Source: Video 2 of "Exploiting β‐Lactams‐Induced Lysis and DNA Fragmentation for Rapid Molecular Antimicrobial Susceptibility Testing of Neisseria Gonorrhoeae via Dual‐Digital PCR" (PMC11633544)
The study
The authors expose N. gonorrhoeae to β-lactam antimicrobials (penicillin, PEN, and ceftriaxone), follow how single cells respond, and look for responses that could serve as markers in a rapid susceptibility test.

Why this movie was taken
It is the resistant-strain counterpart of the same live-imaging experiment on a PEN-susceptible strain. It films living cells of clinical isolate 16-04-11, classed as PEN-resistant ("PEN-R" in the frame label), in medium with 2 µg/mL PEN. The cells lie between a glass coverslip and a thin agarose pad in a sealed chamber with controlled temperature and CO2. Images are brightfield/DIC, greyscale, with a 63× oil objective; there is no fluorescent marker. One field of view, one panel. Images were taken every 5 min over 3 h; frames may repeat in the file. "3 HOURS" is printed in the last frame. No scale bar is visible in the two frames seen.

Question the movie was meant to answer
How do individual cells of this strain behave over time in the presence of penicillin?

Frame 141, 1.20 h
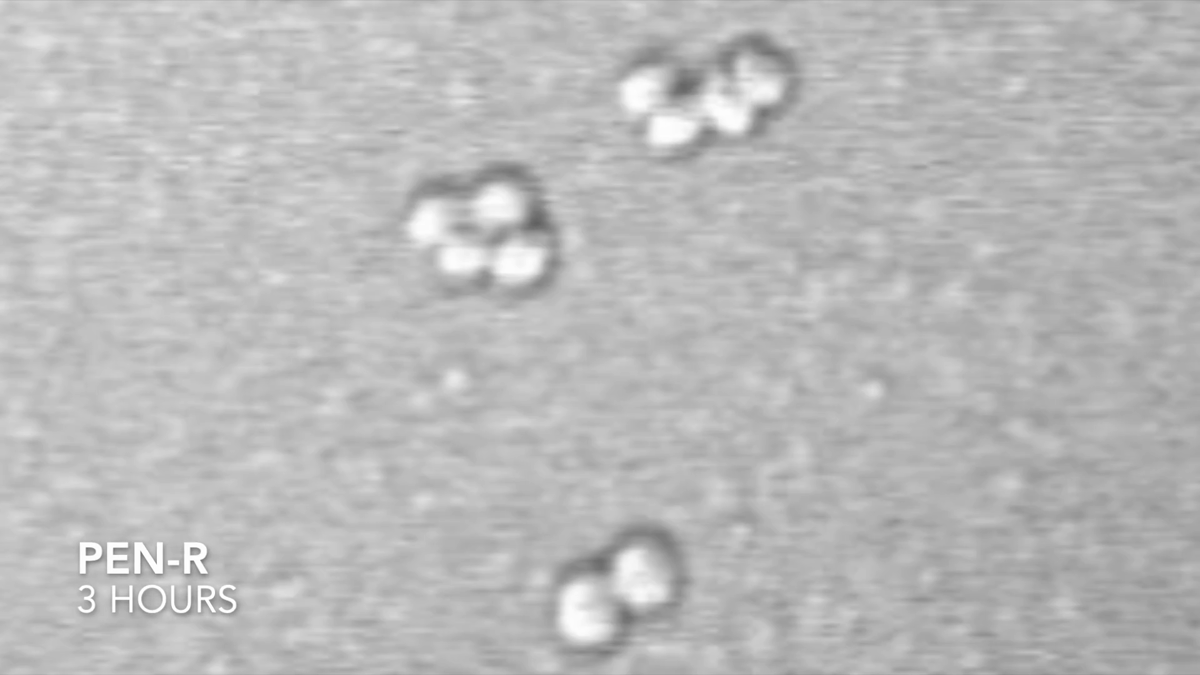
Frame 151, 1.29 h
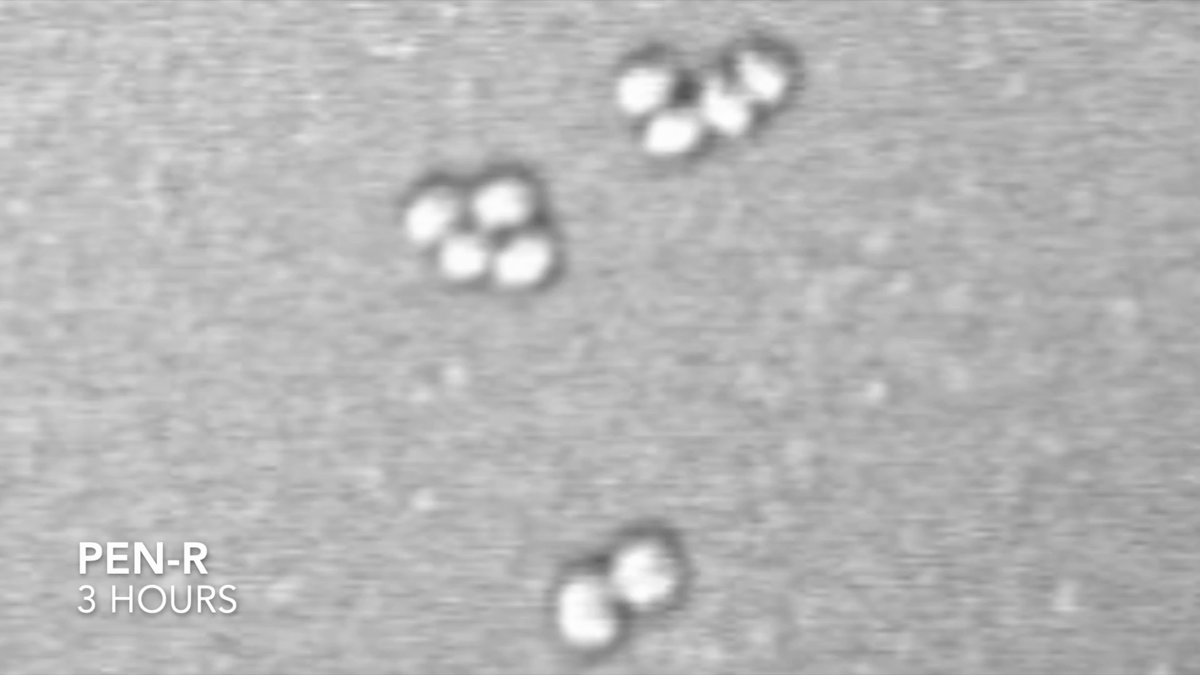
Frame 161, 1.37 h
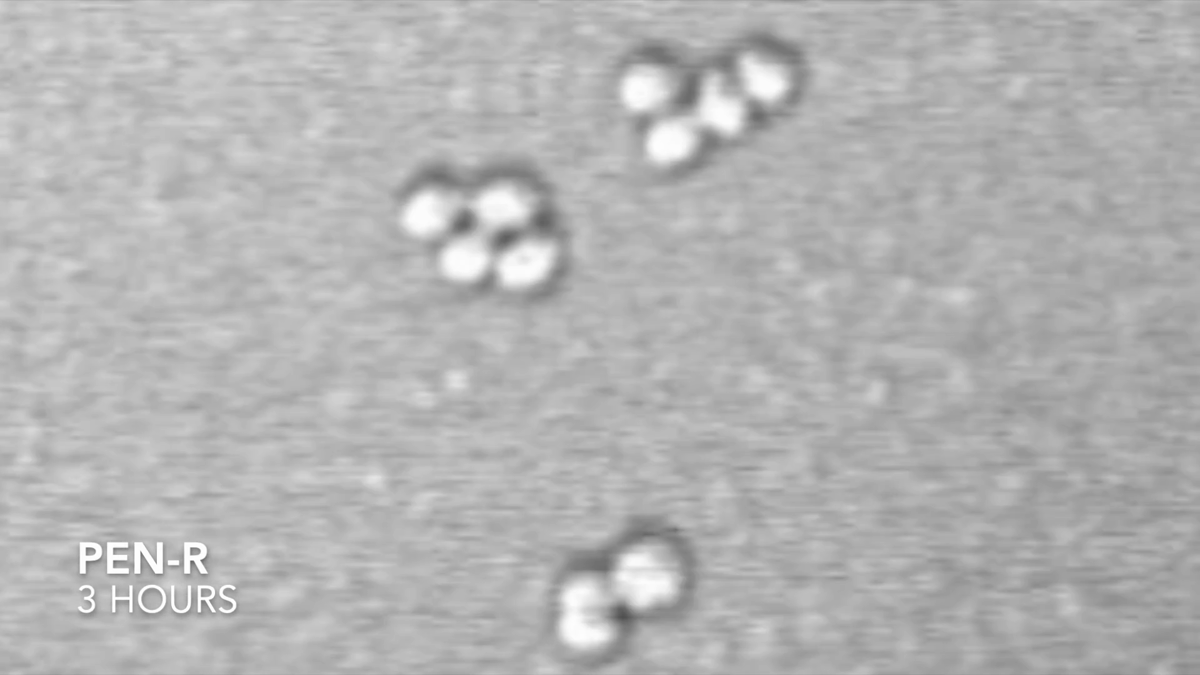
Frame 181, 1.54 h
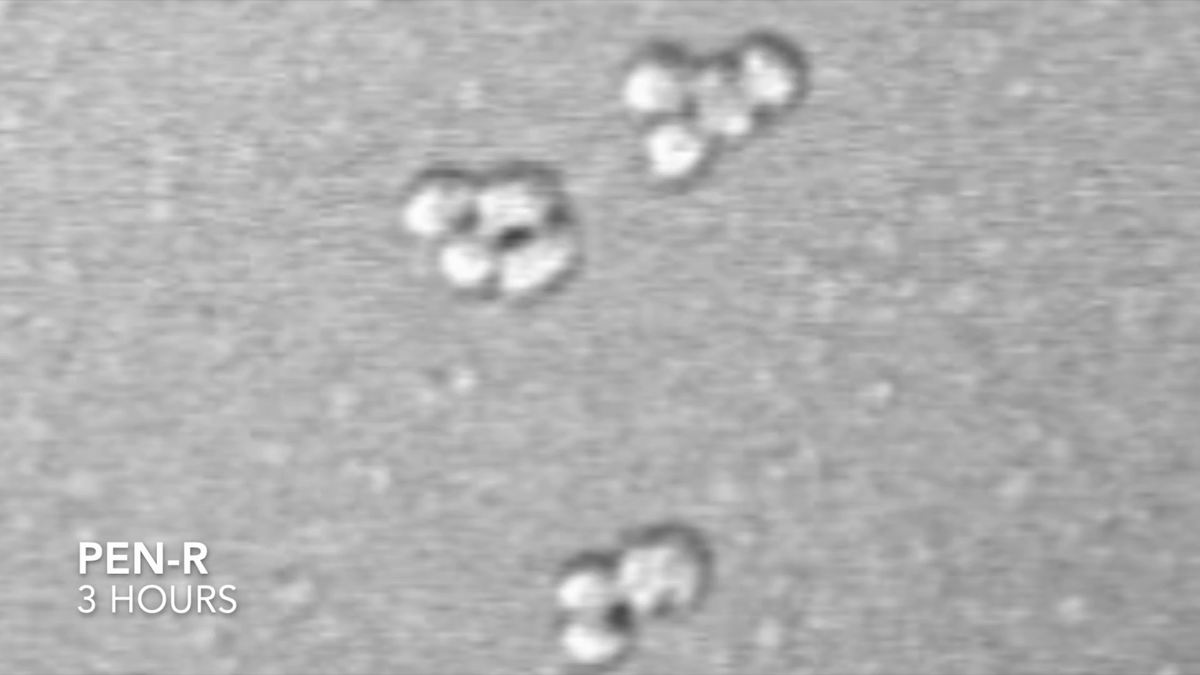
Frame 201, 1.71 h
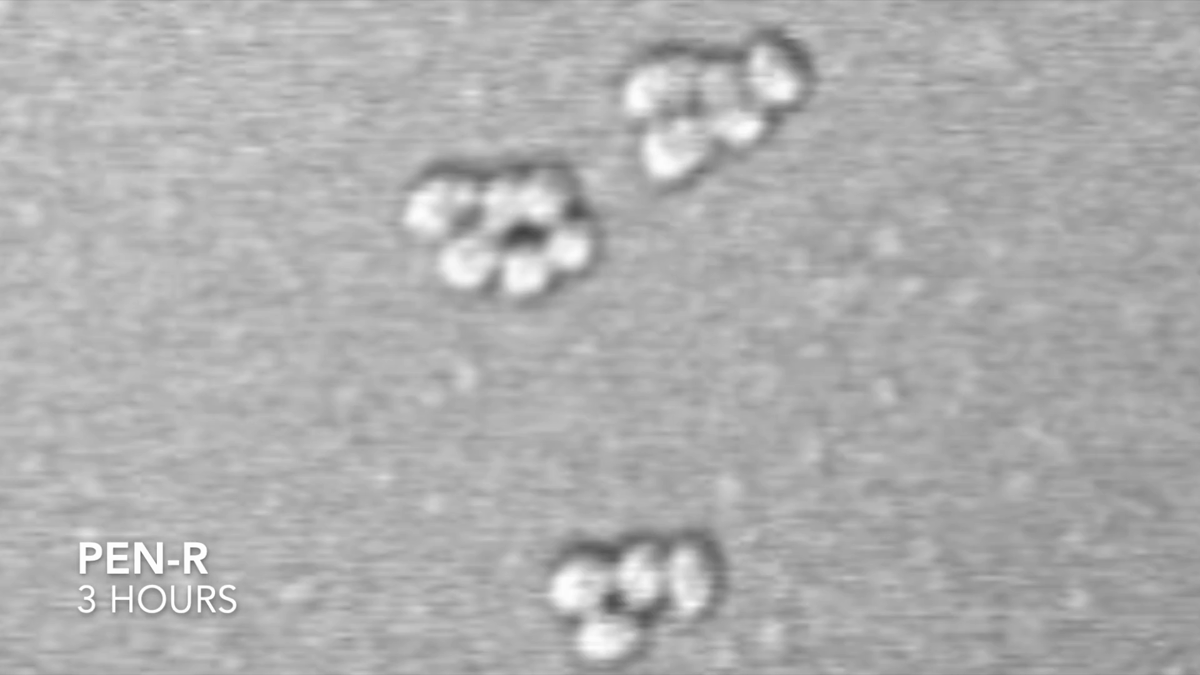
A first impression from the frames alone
Both deaths fall about one inter-division interval after the cell's birth, when it was due to furrow. Seen: the zigzag end cell is born from the furrow of about 1.20 h. It is still undivided when its sister, the inner cell, furrows at about 1.7-1.9 h, and it vanishes by 1.97 h. The second cell is born at about 1.7-1.9 h and becomes a ghost by about 2.5 h. Both ages are roughly 40-50 min, close to this strain's furrow spacing. Established: beta-lactam lysis in cocci often starts at the septum, where wall cutting and synthesis are concentrated. Inference: death may be a failed septation in a cell with marginal PBP2 activity, so a resistant isolate would die at a cell-cycle checkpoint rather than at random. Against this, there are only two events, and many cells of similar age in the late stall survive.

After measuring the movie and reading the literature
Two lysis ages match, but prove no checkpoint
In a penicillin-resistant gonococcus, 2 of 40 tracked cells burst about 45-50 minutes after birth, but two deaths, one of them after the whole field had stopped dividing, cannot show that cells die when they are due to divide.

The tests this idea needs cannot be run here: the movies include no untreated film of this isolate, no septum marker, and only two deaths. What follows is what the pixels allow.

A gonococcus divides by cutting a furrow across itself, where wall-building and wall-cutting enzymes meet. The first reader saw two cells of a penicillin-resistant isolate die at about one division interval of age and proposed a failed septation.

The deaths are there: 2 of 40 tracked cells. The movie is 36 images 5 min apart, each repeated. The zigzag end cell, born at 60-65 min, is whole at 110 min and a pale arc at 115. The tetrad cell, born at 95-100 min, is smaller at 140 min and a ghost at 145. Ages are about 45-55 and 43-50 min.

Some measurements favour the reader. The first cell had not furrowed when all three of its relatives had, and both ages lie near the median interval of 55 min, which random death would match in about 4% of draws (0.3-12% allowing for timing error). But the idea was drawn from these same deaths.

More speaks against it. Intervals range from 35 to 70 min, and 8 of 13 dividing cells furrowed later than 50 min, so neither dead cell was clearly overdue. The two ages agree with each other no better than chance gives in 16-20% of draws. The second cell died after the last furrow in the field, at about 132 min. All 21 last-generation survivors reached 43 min undivided, and 17 passed 48. No septum can be resolved.

The other movies do not settle it. In untreated Video S3 one cell of another strain becomes two-lobed, swells and collapses; perhaps a failed division, but without penicillin. In Video S1 cells do not divide, so age cannot be scored.

The paper reports no discernible effect of penicillin on this isolate. Density curves overlap, and its free-DNA score is near 1, though DNA assays cover only the first hour. It explains background DNA by autolysis. Gonococcal autolysis is well described, and lysis at incomplete septa is known in an S. aureus mutant.

My reading: sporadic autolysis with coincidentally similar ages, about 65%. Residual drug lysis unrelated to age, 18%. A division-step death, 15%, of which the PBP2 checkpoint is about 3%. Ages at death are seen; every cause is inferred.

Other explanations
1. Residual penicillin lysis not tied to the cell cycle: about 18%. For: drug is present, and the loss of cell 1 within 5 min resembles the paper's 'abrupt lysis'; the treated resistant TUNEL tail in Fig 2B looks slightly larger by eye, though the paper reports no significant difference. Against: overlapping density curves (Fig 1E), similar microwell counts (Fig 2A), Ss near 1 (Fig 4C).

2. Lysis at a division step, from drug or from normal hydrolases: about 15%, including about 3% for the proposed marginal-PBP2 checkpoint. For: the 4% closeness test and cell 1's lag behind 3 of 3 relatives; in S3 one untreated cell becomes two-lobed (frames 81-121), swells (131-151) and collapses (161); gonococci have separation enzymes. Against: 2 events, no septum resolved, cell 2 in a non-dividing field, 17 of 21 last-generation survivors beyond 48 min. If S3 is the same process, penicillin is not needed.

3. Artefact (focus, movement, splice): about 2%. Against: neighbours stay sharp, residues persist in place for 30-60 min, stills change regularly.

The late stall is not evidence for drug action: the untreated panel of Fig 1F also changes little from 2 to 3 h by eye.

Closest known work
Nearest opened: PMC6760813 (passages). S. aureus clpX mutant cells lyse during daughter splitting with incomplete septa; 16% lyse without drug and oxacillin reduces this. Same: a coccus dying at a division step. Differs: species, mutant, septum evidence, opposite drug effect.

PMC11633544 (source, opened): same movie; autolysis as background; no lineages.

PMC11798529 (passages): gonococcal autolysis in stationary phase and buffer, with ghost cells. Differs: populations, no lineages.

PMC10333910 (passages): E. coli beta-lactam lysis probability rises with filament length. Differs: filamenting rod.

PMC8372035 (passages): E. coli lysis and bulging under cephalexin. It cites Chung 2009 (PMC2799840), whose title says rapid beta-lactam lysis requires division machinery; not available.

PMC6365954 (passages): gonococcal separation amidase and proneness to autolysis; it cites PMC1636224, not available.

Left as new: only the ages of two dying gonococci, too few to be a finding.

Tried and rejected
Watershed areas leaked between touching cells; radial half-height areas were used instead and are approximate. The dip score for septa gave false positives and was dropped. Foreground area depends on threshold and focus. I looked for swelling like that in S3 and found none in either cell. Jittering the lineage times left the mutual-closeness test unconvincing (median 0.20, 5-95% range 0.015-0.48) and the closeness-to-interval test suggestive (median 0.04, 0.003-0.12); the second is against my reading. Other chance figures: both deaths in a 40-55 min window about 4-5%, in 35-60 min about 10-13%. Rough power: if 60% of deaths fell in a window expected to hold 20%, 2 deaths could never reach 1% significance and 15 would do so about 79% of the time. Title and abstract searches showed no gonococcal lineage study of age at lysis; that is not proof of absence.

